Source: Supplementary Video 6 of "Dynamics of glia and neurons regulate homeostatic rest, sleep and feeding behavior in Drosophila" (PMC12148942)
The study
The authors use two-photon calcium imaging over days in head-fixed adult female Drosophila walking on an air-supported ball in virtual reality, to ask how glia and sleep-related neurons behave across activity, rest and feeding.

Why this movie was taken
It is one of six example long-term recordings, one per fly. Ensheathing glia express the calcium sensor jGCaMP8m (56F03-GAL4). Left: raw imaging data, colour-coded for intensity; each image averages 60 frames (1 s), recorded about once a minute. The arc on the surrounding ring is the orientation of a virtual stripe relative to the fly (blue by day, gray at night; fly's head towards the top). Right: side view of the fly on the ball, with an automatic behaviour label. Bottom: whole-experiment plots of velocity, classified behaviours (feeding, discomfort, grooming back/front, walk, proboscis, stop) and ΔF/F from the ellipsoid body (EB, green) and fan-shaped body (FB, blue); gray shading is night. An automated feeder supplied food, typically every 4 h. The clock runs from 0 to about 49 h. No scale bar.

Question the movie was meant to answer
How does calcium in ensheathing glia of the EB and FB vary over two days, and does it relate to the fly's behaviour or the time of day?

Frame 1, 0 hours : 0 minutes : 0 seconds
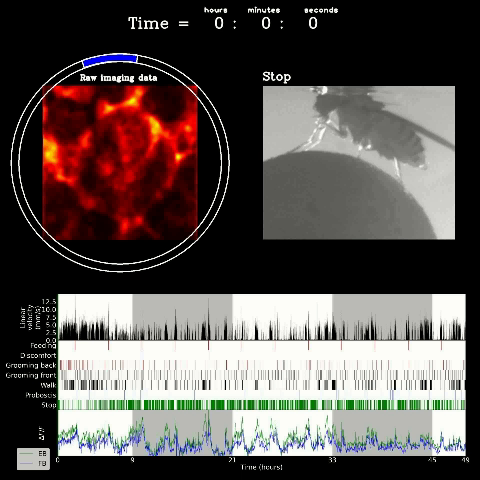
Ensheathing glia wrap the compartments of the fly's central brain, lining the boundaries between neuropils with flattened processes. Here they surround the ellipsoid body (EB), a ring-shaped centre for heading that also receives sleep-promoting ring neurons, and the fan-shaped body (FB), which helps steer navigation and also contains sleep-regulating neurons. In other work, ensheathing glia take up transmitter, clear debris and influence sleep, so their calcium could report the accumulated demands of neural activity. The experiment asks whether jGCaMP8m fluorescence in these sheaths follows walking, rest, meals or time of day over two days.

At the start, it is daytime and the fly stands on the ball, scored as "Stop", with the virtual stripe nearly straight ahead. Glial signal is strongest in strands and junctions outlining a rounded central compartment, probably the EB, and weaker inside it, as expected for cells that enclose neuropil. A single raw image mixes calcium with sensor level and the amount of membrane, so these bright junctions need not be more active. The whole-recording plots already show EB and FB glia rising and falling together over hours, which suggests a shared slow drive, but its cause must be tested against behaviour.

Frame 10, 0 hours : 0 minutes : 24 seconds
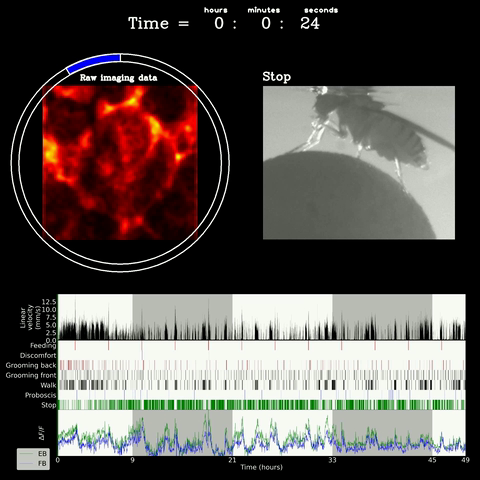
The ensheathing glia show no detectable calcium change over these 24 seconds, but they are imaged only about once a minute, so the same snapshot is probably being held and a brief transient would be missed. The fly remains in "Stop", yet not perfectly still: its hind leg reaches a little farther back along the ball while the stripe drifts about 10° to its left. In closed loop, this would fit a slight rightward turn, probably a postural adjustment or a small slip of the ball rather than walking. "Stop" therefore need not mean sleep.

The whole-recording plots, now sharper, show meals about every 4 h. Many EB and FB glial peaks fall near a meal and are followed by a decline, although other peaks accompany walking bouts without one. This suggests that feeding could help reset a slowly accumulated glial signal, a possibility to check as the clock reaches the first meal near 2 h.

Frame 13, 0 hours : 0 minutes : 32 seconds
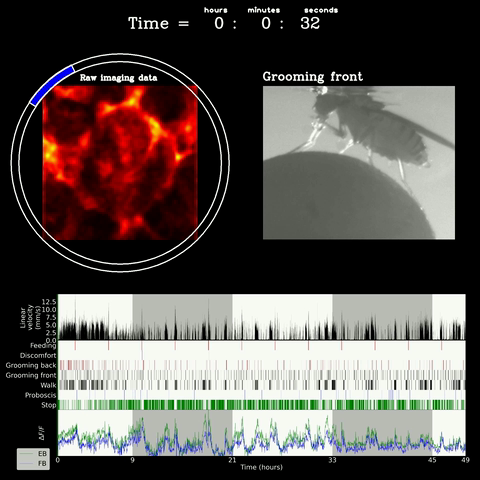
The fly has switched from standing to front grooming, while its ensheathing glia keep almost the same calcium pattern. The forelegs are now drawn closer together beneath the head, and a middle leg is braced forward on the ball. In other work, front grooming is triggered by mechanosensory bristles or internal drive, and run by brain and nerve-cord circuits. The stripe has moved roughly another 25–30° to the fly's left, so the fly probably turned right while repositioning, or its supporting legs rotated the ball as the forelegs began grooming.

Small differences in fine texture suggest that this is a new glial snapshot rather than the held one. The same boundary strands and junctions dominate, and the slight changes are within what noise or tiny brain movement could produce. The start of grooming therefore brings no obvious glial surge, which fits the hours-long rises in the plots, but one-second samples could still miss a brief response.

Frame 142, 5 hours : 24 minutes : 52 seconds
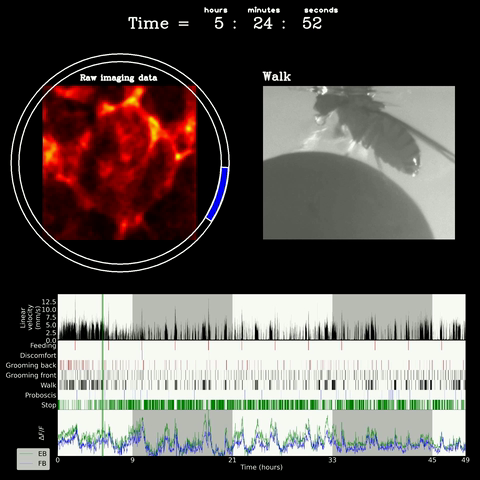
The ensheathing glia have passed through one slow rise and fall. In the plotted record, EB and FB calcium climbs together during the first two hours of frequent walking, peaks around the first meal, then drops and hovers at an intermediate level. This supports a slow, shared drive, but velocity also dips briefly after that meal, so feeding and reduced walking cannot be separated here. Walking resumes in bouts without an equally large glial rise, so locomotion alone does not set the level.

The fly is now walking, its legs blurred by stepping, with the stripe to its right and behind. The glial boundary pattern is nearly unchanged, with one lateral junction slightly dimmer, so the sheaths and sensor appear stable over five hours. The abdomen hangs lower and looks fuller, perhaps from the meal, though posture could explain it. The next meal, near 6 h, should offer another test of a post-feeding decline.

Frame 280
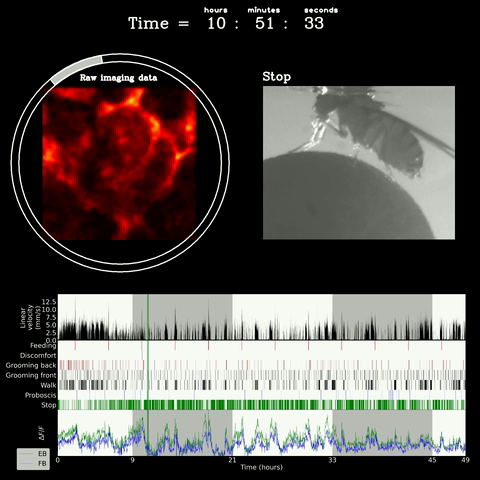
The ensheathing glia have gone through two more cycles and are coming down from the larger one. In the plots, EB and FB calcium rises together to a peak with the meal near 6 h, falls to a trough by about 7.4 h, then climbs from well before nightfall to a taller peak just after the meal near 10 h and drops steeply; the clock now sits near the bottom of that fall. The raw image agrees: the sheath is about 20% dimmer than at 5:25, in every part of the field and with the same pattern. Such an even loss fits falling calcium better than movement, although a gradual loss of sensor signal could add to it.

The fly is in "Stop" at night, forelegs planted, which fits rest but does not prove sleep. From 5:25 to 5:31 it alternated among walking, grooming and pausing, and the sheath changed by only a few percent, so pausing alone does not clear the signal within minutes. Walking was sparse through most of the climb toward 10 h, weakening locomotion as the sole driver. A feeding-linked reset gains support, perhaps through satiety or ensuing sleep, but a brief "Discomfort" episode and movement burst near that meal keep its cause uncertain.

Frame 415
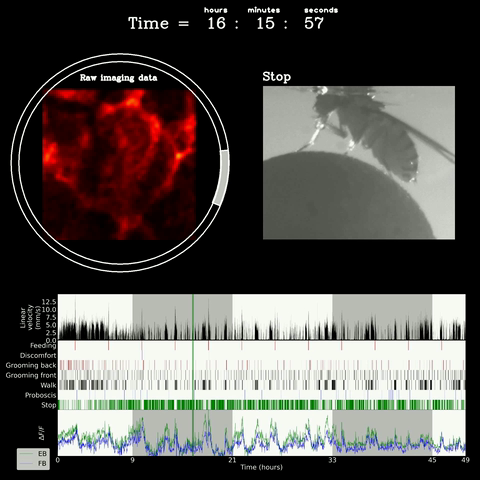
The ensheathing glia have gone through another slow cycle and are again in a low-calcium state, in the second half of the night. In the plots, EB and FB signal bottoms out near 11.5 h, climbs to a peak around 13 h with a walking bout, peaks again around 14 h when the meal and another walking bout coincide, then falls and stays low. The raw image is about 17% dimmer than at 10:51, fairly evenly and with nearly the same pattern, as a calcium fall would produce, although slow loss of sensor signal could add to this.

The 13 h rise comes without a meal, so feeding is not needed to raise the signal. Walking or wakefulness probably contributes to the climb, and the meal or the rest after it to the fall. Between 10:51 and 10:57 the fly alternated among standing, front grooming and walking. The sheath brightened by about 5% across the field early in one grooming bout and then settled back, a small change beside the slow cycles. Its abdomen angle also shifted in those minutes without food, so the fuller look noted earlier may be posture. The fly is in "Stop" now; sleep remains unproven.

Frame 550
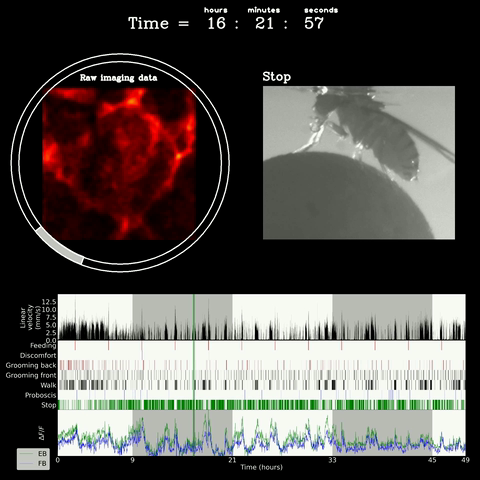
The fly takes a brief walk and grooms its front in the first minute, then stands for five minutes, while its ensheathing glia stay in their low-calcium range. The stripe swings from the fly's right to its left front during that walk and the foreleg sweeps that follow, so these are waking movements. Afterwards the stripe drifts steadily about 75° toward the left rear. Active turning usually comes in bouts, so this slow drift probably reflects ball creep under a passive fly, though tracking drift is possible. The long unbroken "Stop" fits rest, but sleep would need arousal tests to confirm.

The sheath is not perfectly flat. About a minute after grooming ends, it brightens by roughly 8% across the whole field for about a minute and then returns. Movement or defocus would more likely brighten some parts and dim others, so this may be a small shared calcium rise, possibly delayed after the movement, or a fluctuation in the recording. It comes during standing, so it does not track the current act, and it is small beside the slow cycles in the plots.

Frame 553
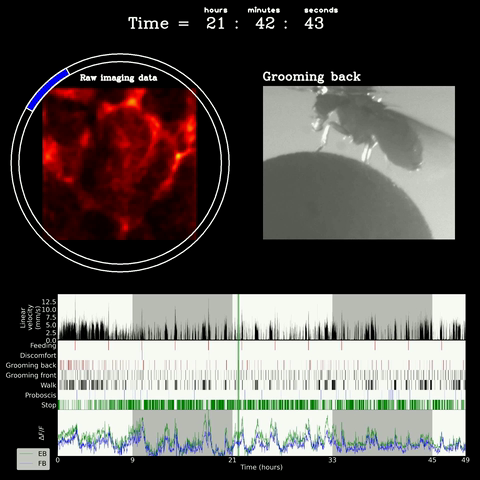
The ensheathing glia have gone through their tallest cycle so far and a smaller one, and now sit at an intermediate level after dawn. In the plots, EB and FB calcium climbs to twin peaks near 17.7 and 18.1 h, each with a walking bout and the second also with a meal, then falls to a trough as the fly mostly stops. A smaller peak near 20 h accompanies walking and declines without a meal. Feeding is therefore not required for the fall, which weakens the feeding-reset idea and favours buildup during active waking and recovery during rest, perhaps sleep.

The current snapshot agrees with a modest recovery: several lateral junctions are brighter, though parts of the rim are dimmer, so focus may contribute. The fly is now scored as grooming its back; its hind leg no longer reaches the ball beside the abdomen and the wing outline is blurred, consistent with hind-leg sweeping. Because the big peak occurred at night, light alone does not set the glial level.

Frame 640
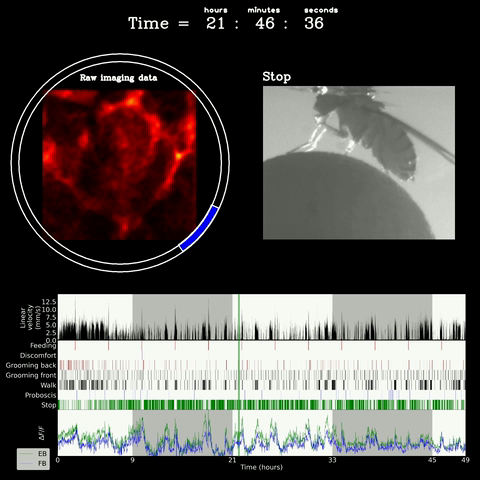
The fly ends its back grooming, takes a step or two, and settles into more than two and a half minutes of quiet standing, during which its ensheathing glia dim slightly but steadily. The sheath loses about 6% over four minutes, spread across most of its strands and junctions. A shared, gradual decline like this could be recovery beginning at rest, although a slow focus or detector drift would look similar, and it is small beside the hours-long cycles. The wings come to rest in sharp outline over a lowered abdomen, so hind-leg sweeping has stopped.

After a small initial drift, the stripe stays nearly fixed at the fly's left front, so the ball can stay put under a quiet fly; the steady drift near 16 h was not a constant rig effect. The standing then ends in a short bout of front grooming, with the forelegs lifted off the ball and reaching forward. The stripe moves from left front through the rear to the right rear during this bout, probably because the supporting legs push the ball. The sheath shows no added change at the onset of this grooming.

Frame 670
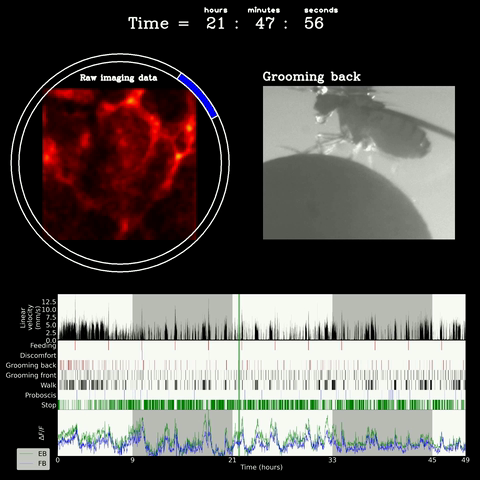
The fly goes from standing to front grooming and then back grooming, while its ensheathing glia hold their intermediate calcium level. For about 50 seconds the forelegs leave the ball, alternately tucking under the head and stretching forward in a blur, probably a mix of head sweeps and leg rubbing. The forelegs then return to the ball and the abdomen lifts nearly level as the hind legs take over. In other work, flies groom front before back because circuits for anterior grooming suppress those for posterior parts, and this sequence fits that hierarchy (PMC4136539).

The stripe creeps less than 20° forward on the fly's right during front grooming, then moves about 60° more around the switch to back grooming, probably because the supporting legs push the ball as they reposition.

A newer glial snapshot shows a slightly brighter, sharper lateral junction, but the sheath as a whole is unchanged. Slight brain movement during the posture change could explain this, so there is no shared response to grooming here.

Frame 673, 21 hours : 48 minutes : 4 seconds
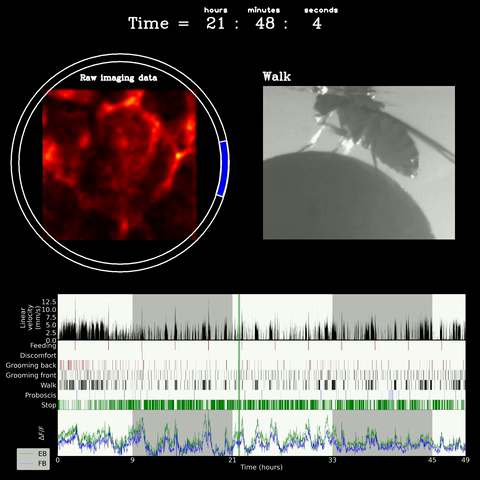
The fly ends back grooming and returns to walking within about eight seconds, and at nearly the same time its ensheathing glia brighten modestly. Its hind leg, which had been sweeping the abdomen, is back on the ball, its abdomen drops from nearly level to its hanging posture, and a foreleg reaches forward to the surface. The stripe swings about 45° farther to the fly's right, which in closed loop fits a left turn as stepping begins. In other work, descending and nerve-cord circuits make grooming and walking compete for the same legs, so one must stop before the other starts.

The freshly sampled sheath is about 8% brighter than the one before it, and the rise covers the whole field, including both flanks and the compartment interior. Brain movement with the posture change would more likely brighten some parts and dim others, so a small shared calcium rise is plausible. The cause is open: it could follow the grooming, the step or the arousal behind both, and a rise of similar size came during quiet standing near 16:18. A second possibility is a brief fluctuation in the recording itself. Either way, it is small beside the slow cycles in the plots.

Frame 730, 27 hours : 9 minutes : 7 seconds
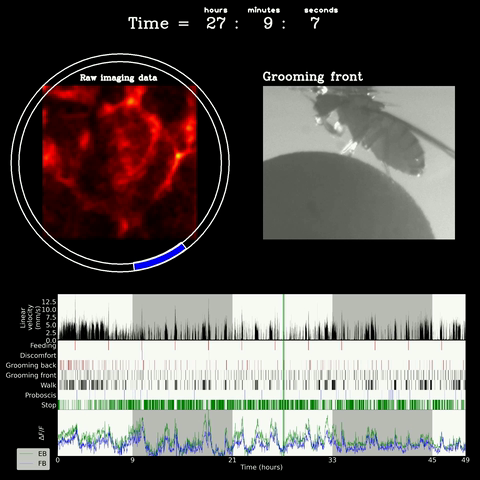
The ensheathing glia have passed through three more cycles and are back near a trough in the second day. In the plots, EB and FB signal peaks together near the meal at about 22 h, near 24 h with a walking bout but no meal, and then twice, near 25.6 h with walking and near 26.2 h just after a meal, before falling to a trough near 26.8 h as "Stop" dominates. The 24 h cycle repeats the key test: the glia rise with activity and recover without food, so a meal is not needed for either phase. In the raw sheath, the upper junction is slightly dimmer than at 21:48 while the lower rim of the compartment is clearly brighter. A shared calcium change should not split like this, so the focal plane has probably shifted and the snapshots no longer compare cleanly across hours.

At 21:48 the short walk gave way to front grooming and then standing. At 27:07 the fly stands quietly for more than a minute with a nearly fixed stripe, then lifts its forelegs to groom its front, with a brief walk in between. The stripe travels from the right across the front to the left and rear, more than half a turn, as the walk and the supporting legs move the ball. The sheath brightens by about 5% across the field as this activity begins, a small change beside the plotted cycles.

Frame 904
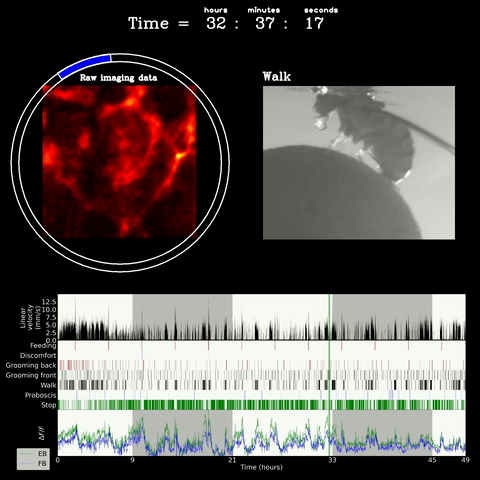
The ensheathing glia have climbed out of the 27 h trough through a series of cycles. In the plots, EB and FB calcium rises together to a peak with walking and the meal near 30 h, falls, makes a smaller peak near 31.4 h with walking, then reaches a taller one near 32.3 h with more walking but no meal. The clock is now on the early fall from that peak. The raw sheath is about 5% brighter than at 27 h, most of it along the lower flank and lower rim, so rising calcium is probably mixed with a continuing focal shift. The plots again favour a signal that accumulates over active waking, possibly helped by evening arousal before lights-off.

From 27:09 to 27:13 the fly keeps returning to front grooming, interrupted by standing and by brief walks, and ends with back grooming. After 32:34 it passes from front to back grooming and back to front, stands, walks, grooms its back again and then walks. The order is therefore not always front before back: the known hierarchy biases the sequence without fixing it. The sheath varies by no more than a few percent through these switches. The abdomen now curls steeply toward the ball with no egg in view, probably a walking posture.

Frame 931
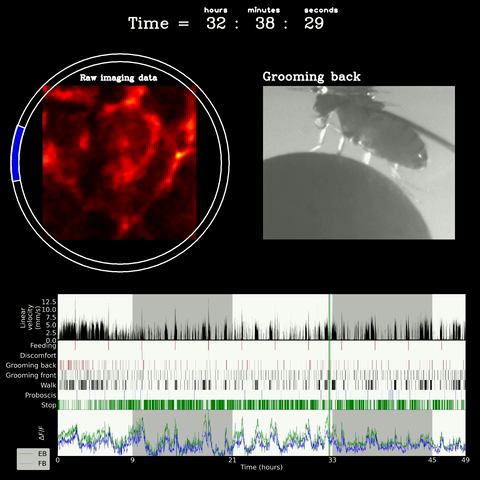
The fly leaves walking and runs through front and then back grooming in just over a minute, while its ensheathing glia dim only slightly from the level held after the 32.3 h peak. It stops within 16 seconds, lifts its forelegs to groom its front by 37:41, takes a brief step at about 38:13, then grooms its back by 38:21, with forelegs planted, hind legs off the ball and abdomen raised nearly level. Front before back again fits the known suppression hierarchy (PMC4136539), although the step between them shows that the two bouts are not one continuous program. The steep abdominal curl relaxes without visible egg laying, as expected of a walking posture.

The stripe swings roughly 90° toward the left rear as walking ends, probably a right turn. It then swings forward by about 100° and back by about 60° around the step and the back grooming, more likely from supporting legs pushing the ball than from navigation.

Across refreshed glial snapshots, the sheath loses about 3% once walking stops. A minute without walking therefore clears little of the accumulated signal, consistent with recovery taking longer.

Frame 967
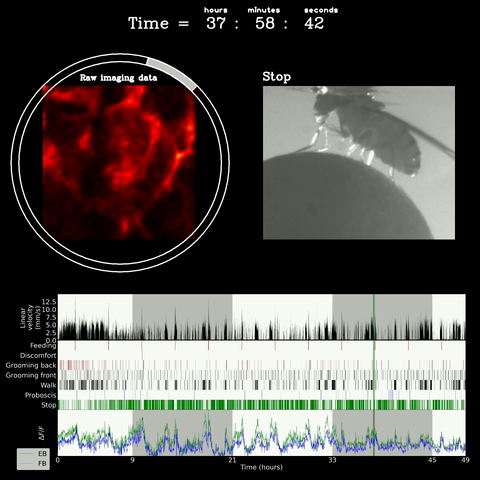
The ensheathing glia have recovered from the 32.3 h peak, passed through two more cycles and are in a smaller buildup on the second night. In the plots, EB and FB calcium falls by about 32.7 h, rises again with the walking bout just after lights-off at 33 h, drops to a low near 33.8 h, peaks sharply with the 34 h meal, then stays low for about three hours while "Stop" dominates. It rises together with the concentrated walking at 37–38 h. Buildup thus again accompanies activity, and it precedes the meal due within minutes. The 33 h walking bout comes with a renewed rise, so the falls on either side still line up with less walking.

The raw sheath is about 15% dimmer than at 32:37, fairly evenly across the field. The sheath was brighter in the first minutes of the recording, when plotted ΔF/F was close to the present level, so raw brightness has been drifting down independently of the plotted signal. Gradual sensor loss or focal shift therefore has to be considered when later peaks look smaller.

At 32:38 the fly goes from back grooming to a brief walk, swinging the stripe from left rear to right front within 16 seconds, then stands with it nearly fixed while the sheath fades by a few percent. Now it is in "Stop" again, within or just after a walking bout, so it need not be asleep.

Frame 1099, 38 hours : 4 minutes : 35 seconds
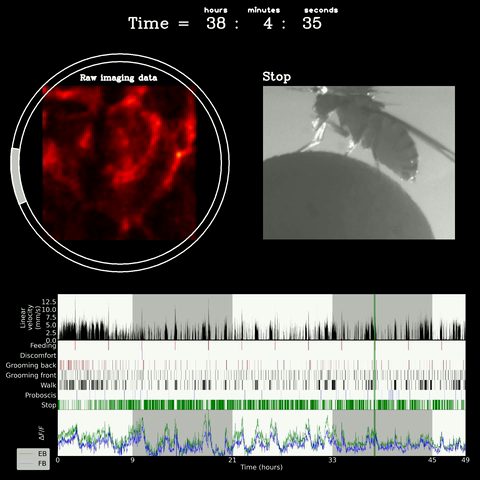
The ensheathing glia stay near the top of their small 37–38 h buildup while the fly moves from restless switching to quiet standing. In the first three and a half minutes it alternates among standing, short walks, front grooming and repeated back grooming, and is twice scored for proboscis movement, at about 38:00 and 38:01. Until about 38:02 the stripe makes large jumps from one side of the fly to the other, as turns and pushes on the ball would produce. These proboscis movements come between bouts of grooming and walking, so the fly is awake for them; they could be cleaning of the mouthparts or a search for food. No sampled moment is scored as feeding.

In the last two and a half minutes the fly is in unbroken "Stop" and the stripe only creeps about 30° toward the left rear. This fits a settling fly on a slowly creeping ball, but not yet proven sleep.

The sheath loses about 5% across these minutes, mostly in the first one, and then holds. The plots place the meal at almost this moment, so its effect on the decline that follows cannot yet be separated from that of stopping.

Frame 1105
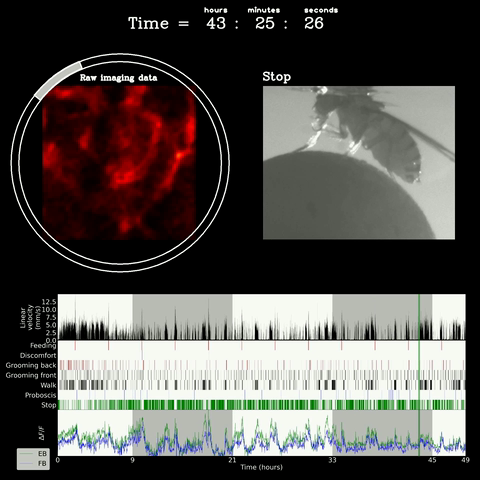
The ensheathing glia have recovered from the 38 h buildup and gone through two smaller cycles. In the plots, EB and FB calcium settles low as "Stop" dominates, rises together with a walking bout near 40.5 h without a meal, rises again around the 42 h meal and the walking just before it, then falls. The raw sheath agrees only partly: the upper junction and compartment interior are dimmer than at 38 h while the lower rim is as bright or brighter, so a focal shift accounts for much of the change.

The plots also show a cluster of proboscis movements near 40 h, mostly within "Stop". In other work, bursts of rhythmic proboscis extension mark a deep sleep stage that has been linked to waste clearance, although such bursts also sometimes occur in awake flies (PMC12188248). The fly may therefore have been asleep near 40 h, but it also made proboscis movements while clearly awake around 38:01, so the label alone cannot show it.

The fly is again in "Stop", its abdomen hanging low over the ball, a posture that can look full whether or not it has recently fed.

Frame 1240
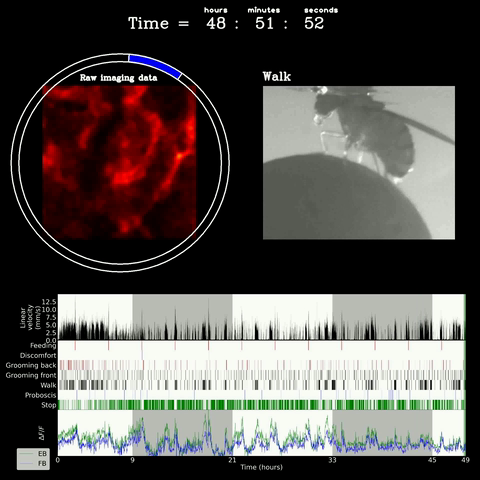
The ensheathing glia end the recording at a modest calcium level, after weaker cycles than on the first night. In the plots, dense walking from about 43.5 to 45 h accompanies only a low EB and FB plateau. A sharper joint peak then comes near the 46 h meal with only one short walking bout, so step count does not set peak height. Feeding or arousal probably adds to the drive. The signal falls again as "Stop" returns, with a slight rise during the walking bouts at about 47.5–48.3 h.

After 43:25 the fly stands for three more minutes, then alternates back grooming, walking, front grooming and short pauses. The sheath is steady through the standing and brightens by about 6% across the field during the walking that follows, a small shared rise that fits a modest drive from locomotion or arousal. By 48:51 the fly is walking in daytime with its abdomen hanging toward the ball.

The sheath pattern is now clearly different from the first day. The upper junction has lost more than half its brightness while the lower rim of the compartment has become the brightest part around it. A tilt or shift of the focal plane is the likeliest reason, but loss of sensor or change in the tissue cannot be excluded, so the smaller late cycles have no certain cause.

Across two days, the glia fit slow integration of waking activity with recovery during rest, but this correlation alone cannot prove sleep need or cause.

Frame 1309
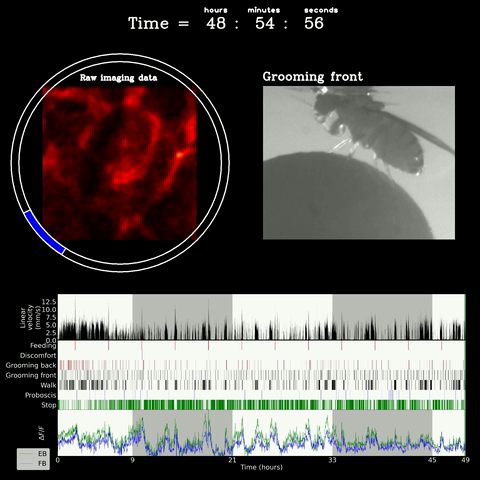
The fly ends its last walking bout and turns to front grooming for more than a minute, and its ensheathing glia dim slightly as it does so. It walks from 48:51 to 48:53 with three short pauses, then by 48:53:52 lifts its forelegs off the ball, tucking them under the head and at one point reaching forward, probably alternating head sweeps with leg rubbing. A short pause and a step interrupt this grooming at first, before it becomes continuous. The sheath loses about 6% over most of the field around the switch from walking to grooming and then holds. A small shared fall when stepping stops would fit a minor locomotor or arousal component in the signal, although slight brain movement with the new posture could contribute.

During walking the stripe swings from right front to the left side and rear, as turns would produce. During grooming it moves in jumps from the right through the rear to the left rear, probably because the supporting legs push the ball.

The abdomen lifts and looks slimmer within these minutes, without food or visible egg laying, so its hanging shape while walking was posture and not a sign of fullness.

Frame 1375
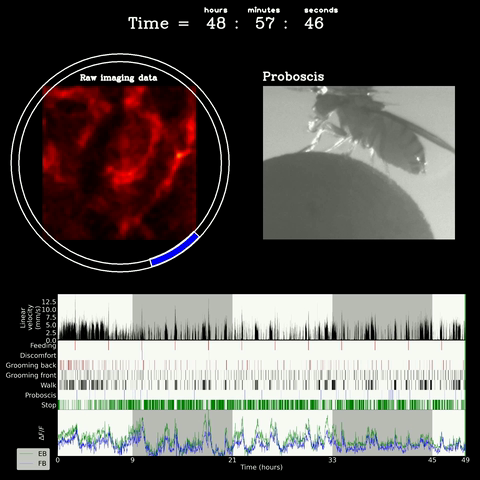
The fly prolongs its front grooming for about two more minutes, with one brief pause, then plants its forelegs in "Stop", grooms its front once more for a few seconds and is scored for proboscis movement about half a minute after the long bout ends, while its ensheathing glia show no clear shared calcium change. This proboscis event follows so closely on grooming that the fly is almost certainly awake, and no feeding is scored. It could be cleaning the mouthparts or probing a foreleg. The label alone therefore cannot identify deep sleep, which adds caution to my reading of the cluster near 40 h.

The stripe swings back and forth behind the fly, including a jump of about 60° to the right rear at the end. These reversals fit supporting legs nudging the ball better than sustained turning.

The sheath stays within about 3% of its level throughout. The lower rim becomes thinner and the lower flank strand more continuous, but a similar pattern appeared and reversed during grooming. Slight brain movement as the forelegs reach forward is the likelier cause, consistent with glia whose main swings follow hours of activity.

